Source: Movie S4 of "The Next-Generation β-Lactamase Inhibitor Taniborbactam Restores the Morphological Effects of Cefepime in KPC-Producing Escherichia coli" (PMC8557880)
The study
The authors use live time-lapse microscopy to examine the shape, growth and division of E. coli CDC-0001. This strain makes KPC-3, a β-lactamase that can break down cefepime. Cefepime is a β-lactam that binds penicillin-binding proteins, mainly PBP3, needed for septal wall synthesis. Taniborbactam is a β-lactamase inhibitor.

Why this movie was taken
It belongs to the recovery assays. Log-phase cells were incubated for 4 h with or without drug, pelleted, resuspended in fresh medium and imaged under a nutrient agarose pad. Left panel: no pretreatment. Middle: pretreated with 4 µg/ml taniborbactam. Right: pretreated with 4 µg/ml cefepime plus 4 µg/ml taniborbactam. Pretreatment drugs were washed away; according to the movie legend, all three panels were then given 4 µg/ml cefepime, and imaging began at that point. Transmitted-light (phase) images, no fluorescent marker, ×40 objective, one image every 3 min for 12 h; printed clock in h:min. No scale bar.

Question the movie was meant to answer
How do the cells' shape, growth and division over time in cefepime depend on the pretreatment they received?

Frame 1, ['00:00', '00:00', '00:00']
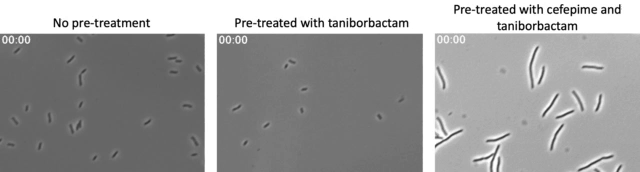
Each E. coli cell grows as a rod by inserting peptidoglycan along its side wall, then divides when FtsZ organises a septum at midcell and PBP3 crosslinks the new septal wall. Cefepime acylates mainly PBP3, so a cell exposed to it is expected to keep elongating without dividing. In this strain KPC-3 in the periplasm can hydrolyse cefepime before it reaches its target, unless taniborbactam occupies the enzyme's active site. With the pretreatment drugs washed away and cefepime now given to all three groups, the movie asks whether KPC-3 protects each population again, and whether cells whose division was already blocked can resume it.

At time zero the pretreatments have left different cells. Untreated and taniborbactam-only cells are short rods, some paired end to end like recent or unfinished divisions, so taniborbactam alone has not visibly disturbed division. Cells given both drugs are filaments, about three to four times longer: their side walls kept growing while septation failed, as PBP3 inhibition predicts. Nearly all are smooth, but one long filament at the field's edge has a notch nearer one end, perhaps a stalled septum. Most remain phase-dark and intact, with no obvious bulges. One filament is paler, perhaps having lost cytoplasm, though focus could also explain it. A single frame cannot show which filaments are viable.

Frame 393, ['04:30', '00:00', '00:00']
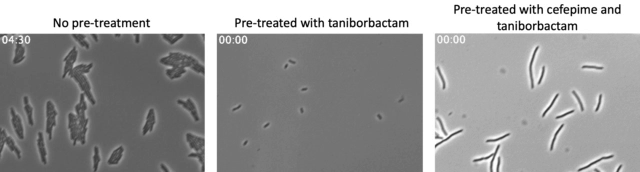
The cells without pretreatment keep dividing despite cefepime, so enough PBP3 must remain active to build septa. KPC-3 probably hydrolyses the drug in the periplasm faster than it can accumulate there. Lengthening and new constrictions are already visible by 0:45, with no obvious long arrest, and by 4:30 nearly every founder has become a packed microcolony of short rods. Lone founders reach only a few cells by about 2:15, then their colonies enlarge faster in absolute terms, as expected when every daughter also divides. After division, daughters slide alongside one another, forming layered, spindle-shaped clusters, and neighbouring clusters begin to merge. No sustained filamentation, bulging or lysis is evident. Even isolated founders grow, which suggests that each cell's own enzyme is protective, although hydrolysis by the whole population could also lower cefepime in the pad.

The other two populations are still held at 00:00, so their unchanged appearance is not growth arrest.

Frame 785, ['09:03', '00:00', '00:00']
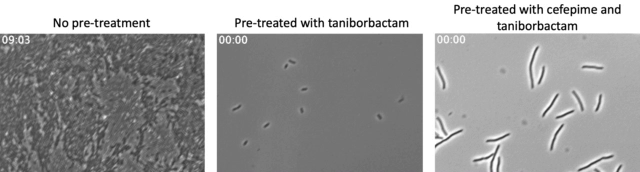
The untreated cells sustain exponential-looking growth in cefepime until they run out of space, so PBP3-dependent division has not collapsed even after many generations. Microcolonies broaden and fuse between about 05:15 and 06:48, the remaining cell-free gaps shrink through 08:18, and by 09:03 the population covers the field. Where single cells can still be made out, they are short rods, and no filaments stream out from the colony edges as they would if cefepime had reached its target. KPC-3 made afresh by each generation probably maintains this protection, increasingly helped by the dense population clearing drug from the pad.

From about 06:48, darker patches appear inside the merged colonies and then spread. Cells there are probably being squeezed out of the monolayer into a second layer, as growth pressure does in other confined E. coli colonies. This overlap hides cell outlines by 09:03, so division and scattered lysis can no longer be judged.

The two pretreated populations remain held at 00:00.

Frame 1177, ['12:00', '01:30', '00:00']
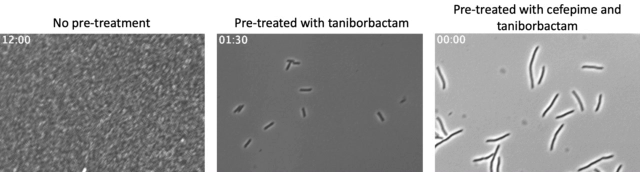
The taniborbactam-pretreated cells have started growing in cefepime, so their side-wall synthesis is working. Lone rods are about a third longer by 00:45, and by 01:30 one well-isolated cell is nearly twice its starting length, still straight, phase-dark and without a clear constriction. Lengthening alone does not show that KPC-3 is protecting them, because a PBP3-blocked cell would also elongate; so far the length still fits one normal cell cycle. Some divisions are nevertheless being completed: the longest founder, which looks like an unseparated pair at 00:00, steps at its middle by 00:45 and then slides into two overlapping cells, and one of the two cells lying close together also becomes an offset pair by about 01:15-01:30. At least the first of these was probably begun before cefepime arrived. Taniborbactam is known to be a reversible covalent inhibitor with a half-life of about 105 min on the related KPC-2 (PMC7038240), so some residual inhibition is possible. Whether the lone rods now divide or become filaments will be the test. One faint cell does not lengthen and may be damaged or dormant.

The untreated population stays confluent to 12:00, its texture becoming more even as cells probably stack further, so division can no longer be followed. The filaments remain held at 00:00.

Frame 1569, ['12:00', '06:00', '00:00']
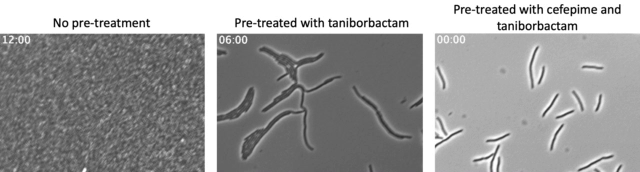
The taniborbactam-pretreated cells answer the earlier question both ways: some divide in cefepime, while others elongate well beyond a normal cell length first. Two lone rods lengthen and then become overlapping pairs by about 02:42, lying side by side by 03:03, and several founders are bundles by 04:33, so some PBP3 is active enough to complete septa. Yet neighbouring rods grow into long, thin filaments, and the most isolated founder stays a single smooth strand, several times its starting length, until about 04:15. It then steps at two places and carries overlapping cells by 04:30-05:00, so even this cell is late to septate rather than permanently blocked.

Elongation is therefore outpacing septation, as expected from partial PBP3 inhibition, and by 06:00 these families are looser and longer-celled than the untreated colonies were at 04:30. Growth itself is not slower: the area of cells increases about sevenfold by 04:30 in both populations. Taniborbactam may linger on some KPC-3 until it dissociates or new enzyme dilutes it, with protection varying between cells. That is not the only explanation, because in the paper's Movie S2 a few sparse cells without taniborbactam also elongate at least threefold in the same cefepime dose before dividing around 2 h. Sparse founders may simply clear less cefepime. No bulging or lysis is evident.

The untreated and double-pretreated populations are held at 12:00 and 00:00.

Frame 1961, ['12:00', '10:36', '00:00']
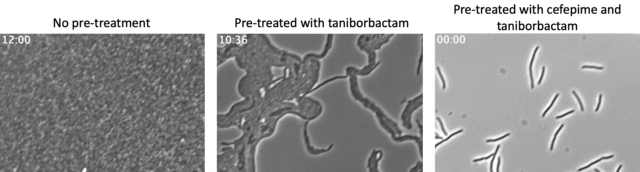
Division is now catching up with elongation in most taniborbactam-pretreated families, so more PBP3 must be escaping cefepime. Strands that were one or two cells wide at 06:00 broaden into ribbons of staggered, parallel cells. The isolated strand, whose cells had already begun to overlap, gains several short cells beside its middle at 06:24-06:50 and is a multi-cell ribbon by 10:36. Any residual taniborbactam is probably dissociating or being diluted by newly made KPC-3, while the growing population clears more drug.

Strands growing between bundles that hold their ends buckle into hairpins from about 06:24, and their cells fill one such loop into a rounded lobe by 09:51. Neighbouring families fuse between 09:03 and 10:36, and shorter rods seem to pack their interiors. From about 09:30 small dark patches appear inside the fusing bundles and are distinct by 10:24, probably the first cells forced out of the monolayer. Recovery remains uneven: a few strands stay thin as they lengthen, either as filaments or unseparated chains. The bright pockets are enclosed cell-free gaps, not evidence of lysis.

The other two populations remain held.

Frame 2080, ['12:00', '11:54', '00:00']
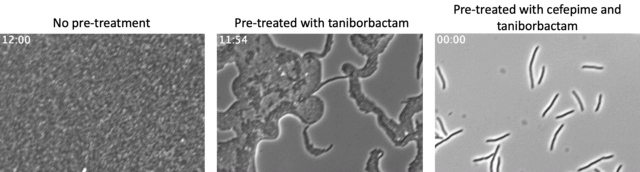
The taniborbactam-pretreated cells are still adding biomass in cefepime, filling gaps and thickening the largest merged colony as well as extending its margin. Its enclosed cell-free pockets shrink steadily from 10:36, and most have closed by 11:54. Dark patches, already present in places since about 09:30, multiply and join from about 11:00, while the outer margin creeps into the bays around it. As in the untreated colonies, cells are probably being forced into a second layer. Patches first appeared there around 06:45, so this population reaches that stage roughly three hours later. That gap does not require slower growth: this field began with about nine founders against about twenty-one, and cell area grew at a similar pace in both over the first hours. The ribbon from the isolated founder also merges with a neighbouring family by about 11:30, leaving only small gaps between them.

The thin strand bridging two families bows and its far end curls into a rounder knot, consistent with continued elongation, a push from the expanding colony, or both. It stays narrow, so recovery remains uneven. Overlap now hides individual divisions and any scattered lysis inside the colony.

The double-pretreated filaments remain held at 00:00.

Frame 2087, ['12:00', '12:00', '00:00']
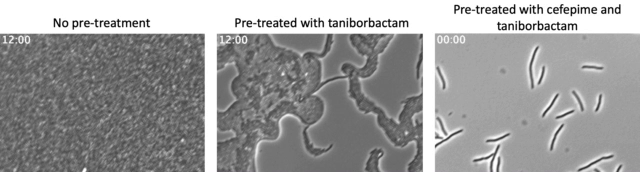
The taniborbactam-pretreated population barely changes in its last six minutes, less than a typical *E. coli* generation, and reaches 12:00 with its merged colonies intact. Despite continuous cefepime it has built large, partly layered colonies, so most founders have enough PBP3 activity to divide, probably because KPC-3 was freed of inhibitor or made afresh. Large cell-free areas remain and the bridging strand is still narrow, whereas the untreated cells were confluent by 09:03. Most of that difference can be explained by founder number: about nine cells started here against about twenty-one, and cell area rose about sevenfold by 04:30 in both. What distinguishes this population is later and less even septation, which left long strands where the untreated cells made short rods, rather than slower growth.

The double-pretreated filaments are still held at 00:00, so their stillness says nothing about viability. They face a harder test, because they start with division already blocked: PBP3 acylated by cefepime must be replaced or recover while KPC-3 may still be partly inhibited. Renewed septation would indicate recovery, and elongation alone would indicate a persisting block.

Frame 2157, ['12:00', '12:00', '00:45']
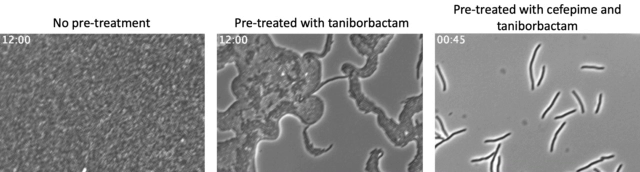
The double-pretreated filaments begin by elongating slowly, almost all without dividing, so many are still alive and building side wall while septation remains largely blocked. Most intact filaments lengthen by about a seventh in 45 min, their poles moving gradually apart as expected when new wall is inserted along the cylinder. Most stay smooth and even in width, with no bulge or lysis. One long filament near the field's edge is the exception: the notch it carried at 00:00 becomes a clear sideways step, so a septum there has probably been completed and its two parts are starting to slide past each other.

This growth is weaker than in the taniborbactam-only rods, which were about a third longer by 00:45, and the untreated cells, which were already constricting. The filaments are therefore not merely blocked at division: their growth is slowed too. PBP3 inhibition alone does not explain that, because in the paper's Movie S1 short cells newly given both drugs lengthen by about half in a similar time. Probably the slowing reflects 4 h of prior exposure, perhaps because some cefepime also reached PBPs needed for elongation, or a lag after pelleting. Continued septal block fits PBP3 still being acylated while KPC-3 remains partly inhibited, but 45 min is too early to exclude recovery.

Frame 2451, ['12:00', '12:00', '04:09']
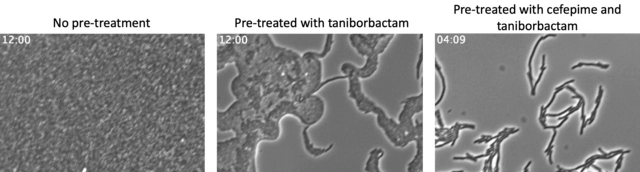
The double-pretreated filaments recover their ability to divide despite cefepime, so enough PBP3 is working again to build septa. Recovery is staggered. The filament that stepped early carries clearly overlapping parts by about 01:30 and side-by-side cells by 02:00, and filaments in the crowded groups near the field's edge separate between about 02:00 and 02:48. Most others keep elongating as smooth single filaments, reaching about one and a half times their starting length by 02:30. They then break at about 03:06-03:30, and by 03:36-04:09 many have become ragged bundles of parallel rods. A filament already holds enough cytoplasm, and probably chromosomes, for several cells, so it can yield several daughters quickly once septation returns. First breaks fall toward one end in several filaments but at the middle of another, so the movie shows no firm preference for the poles.

The clustering of most onsets around three hours suggests a common release, probably taniborbactam leaving KPC-3 or being diluted by new enzyme, with new PBP3 replacing acylated copies. Three hours is nearly two half-lives of the inhibitor on the related KPC-2 (about 105 min, PMC7038240). Earlier division in crowded groups might also reflect faster local hydrolysis of cefepime. The curved filament at the field's edge is among the latest: it widens at one end from about 04:00, but most of its visible length is still smooth. No lysis is evident, so whatever slowed these filaments at first looks largely reversible.

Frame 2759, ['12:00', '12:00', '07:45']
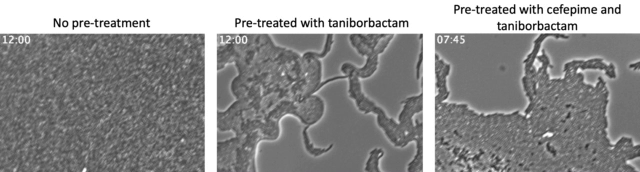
The double-pretreated population has moved from renewed septation to sustained multiplication in cefepime, so the division block was reversible for most filaments. Between 04:09 and 05:57, their bundles broaden into sheets of short, parallel rods with ragged edges. Descendants of one ring of filaments fill its centre by 07:09 and merge with the neighbouring colony by about 07:30. The curved edge filament, which had only begun to divide at one end at 04:09, stays smooth along its lower span until about 05:24 and then becomes a multicellular ribbon, so its recovery was only delayed. The strand beneath the ring keeps dividing along its lower half, while its upper segment stays thin and unresolved until the colonies enclose it.

Dark patches appear by about 07:09 and spread, probably where crowded cells enter a second layer. That stage began near 09:30 in the taniborbactam-only population, but the lead does not show faster recovery, because the filaments started with roughly seven times as much cell material in the field. Each long founder supplies enough biomass for many daughters, and the larger total biomass may also clear cefepime faster through KPC-3. No lysis is evident, though overlap could hide it.

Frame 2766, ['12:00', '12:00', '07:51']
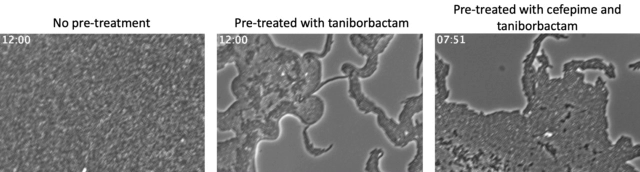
The double-pretreated population keeps growing through these six minutes, but this is only a fraction of a typical *E. coli* generation, so there is little visible change and no new phase of recovery. Descendants of the former filaments press slightly further into the enclosed cell-free pockets, and the small dark patches inside the colony become a little larger, while the outer margin hardly moves. That fits growth spread through the colony interior, with crowded cells probably beginning to overlap where they cannot push neighbours aside.

Cells at the surface still lie as parallel short rods, with no new filaments emerging at the edges, so PBP3-dependent septation appears to be holding in cefepime. Individual divisions cannot be resolved over so short a step. The other two populations remain held at 12:00.

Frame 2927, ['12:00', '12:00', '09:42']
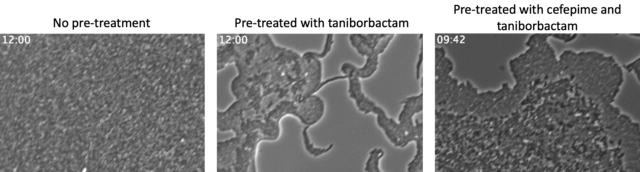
The double-pretreated population is now growing upward as well as outward, so division in cefepime has produced more cells than the monolayer can hold. The dark streaks inside the colony start only a few cells wide, many lying parallel to the rods around them. They lengthen and branch by 08:06–08:27 and have joined into a mottled layer over most of the interior by 09:06. This supports the earlier second-layer reading: cells forced out of the plane probably keep growing and dividing on top of their neighbours. A single-layered rim remains, as in other confined *E. coli* colonies, where pressure is highest in the interior and edge cells can relieve it by moving outward.

The margin is also advancing. The hooked ribbon's bay fills by about 08:45, leaving a rounded lobe, and the larger cell-free areas shrink. Rim cells remain short, aligned rods with no filaments emerging, so septation is holding there. Overlap hides division and any lysis in the interior.

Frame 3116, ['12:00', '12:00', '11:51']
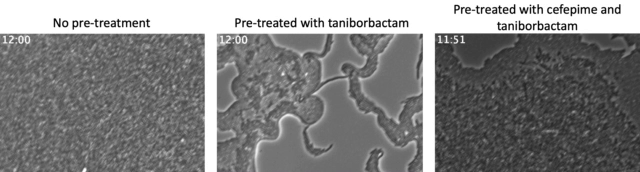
The double-pretreated population, which began as blocked filaments, has nearly covered its field in cefepime, so septation has held through sustained multiplication and protection shows no sign of fading. Colonies advance into the remaining gaps from all sides. The rounded lobe meets its neighbour, its notch is almost filled by about 10:48, and the side gap narrows steadily and is gone by 11:30. Cells along the remaining margins stay short and aligned, without emerging filaments.

The second layer spreads outward behind these margins. Small dark patches also appear ahead of its front, inside the lobe, from about 10:18-10:30, before the front reaches them. New cells are therefore probably forced out of plane locally as the monolayer loses room to expand, as well as the upper layer growing sideways. In *E. coli* microcolonies under agarose, mechanical squeezing is known to start such invasion, often where colonies collide (PMC4208374). The older interior becomes more evenly textured, as the untreated colonies did, probably through further stacking, which hides division and lysis there.

This population reaches about 95% cover roughly three and a half hours after the untreated cells did, although its different starting biomass prevents reading that as a pure recovery delay.

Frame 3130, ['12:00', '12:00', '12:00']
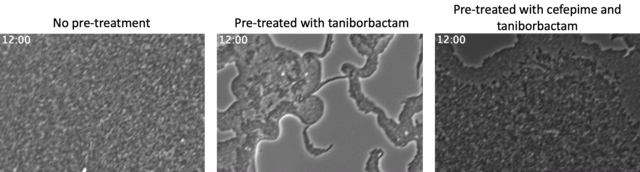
The double-pretreated population ends the recording still growing in cefepime. Over its last nine minutes, less than a typical *E. coli* generation, its cells edge slightly further into the remaining gaps and the second layer creeps after them. The single-layered rim keeps short, aligned rods, with no filaments or lysis evident there, so septation is holding.

With all three populations now at 12:00, pretreatment seems to have altered when division became established, not whether it could be. Untreated cells divided from the start, taniborbactam-only cells passed through a spell of uneven elongation, and most filaments stayed blocked until about 03:06-03:30, with a few dividing earlier. Because most filaments resumed division within a few hours, rare resistant mutants are an unlikely explanation. More probably KPC-3 was freed of inhibitor or made afresh, letting PBP3 work again. The movie measures neither enzyme nor drug, and has no group kept in both drugs. The paper's Movie S1 supplies a partial comparison: cells held in cefepime plus taniborbactam form filaments that do not become colonies by 8 h, and many fade or lyse. That fits removal of the inhibitor as the condition for recovery, although those cells had no 4 h pretreatment.

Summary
*E. coli* elongates by building side wall and divides when PBP3 helps make a septum. Cefepime blocks mainly PBP3, while KPC-3 can hydrolyse the drug unless taniborbactam occupies the enzyme. Untreated cells started as short rods, constricted by 0:45, formed packed microcolonies by 4:30 and were confluent by 9:03. Taniborbactam-pretreated cells also started as short rods. Two founders separated by about 1:30 and two lone rods by 2:42, while the most isolated stayed one strand until about 4:15; at 6:00 the families were long strands and loose bundles. By 12:00 they had built partly layered colonies with open gaps. Cells pretreated with both drugs started as filaments, evidence of blocked septation with continued elongation. They lengthened slowly. A few separated between about 1:30 and 2:48 and most from about 3:06, becoming bundles of shorter cells by 4:09, a broad colony by 7:51 and nearly covering the field by 12:00. KPC-3 probably regained control as taniborbactam left or new enzyme diluted it, while fresh PBP3 restored septation. In the crowded colonies, cells were probably forced into a second layer.

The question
The movie answers this partly. Pretreatment changed starting shape and the timing of division in cefepime, but did not prevent eventual growth. Untreated cells divided as short rods throughout the resolvable period (0:45–9:03). Taniborbactam alone left short rods at 00:00, then elongation outpaced septation, clearest at 6:00, before most families recovered by 10:36. This was not slower growth: cell area rose about sevenfold by 4:30 in both groups, and the later confluence is largely explained by about nine founders against twenty-one. Both drugs left filaments at 00:00 that grew more slowly, about a seventh in 45 min against a third for taniborbactam-only rods; most divided from about 3:06 and their descendants were short rods by 7:51. There is one field per condition, no drug-free or continuously double-treated control in this movie, and no measurement of enzyme or drug. In the paper's Movie S1, cells kept in both drugs stay filamentous to 8 h and many lyse, which supports washout as the reason for recovery. Late layering hides divisions and lysis.

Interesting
1. Most filaments resumed division at about 3:06–3:30, but a few did so earlier, including filaments in crowded groups. Release of KPC-3 from inhibitor (half-life about 105 min on KPC-2, PMC7038240) could set the common timing, and local clearing of cefepime the early ones. I am fairly sure of the timing, not of the cause. Breaks occurred both toward ends and at a middle, so a polar bias is unproven. Imaging FtsZ and labelled septal wall in many filaments, at several densities, would test both.

2. Taniborbactam-only founders varied: some divided while neighbours became long strands, and one bridge stayed narrow to 12:00. The variation is clear, but some strands may be chains. Unequal KPC-3 or residual inhibitor could cause it, yet sparse cells without taniborbactam in Movie S2 also elongated at least threefold in the same cefepime dose before dividing, so low density alone may contribute. Membrane dye would reveal septa; a KPC-3 reporter, varied wash times, matched densities and a drug-free arm would test the cause.

3. The double-pretreated colony layered by about 7:09, against about 9:30 for taniborbactam alone. The filaments started with roughly seven times more cell material in the field, which could explain the lead without faster recovery, and denser populations may clear cefepime sooner. I am confident in the order, not the cause. Matching starting biomass, tracking lineages and measuring cefepime in the pad would separate these effects.

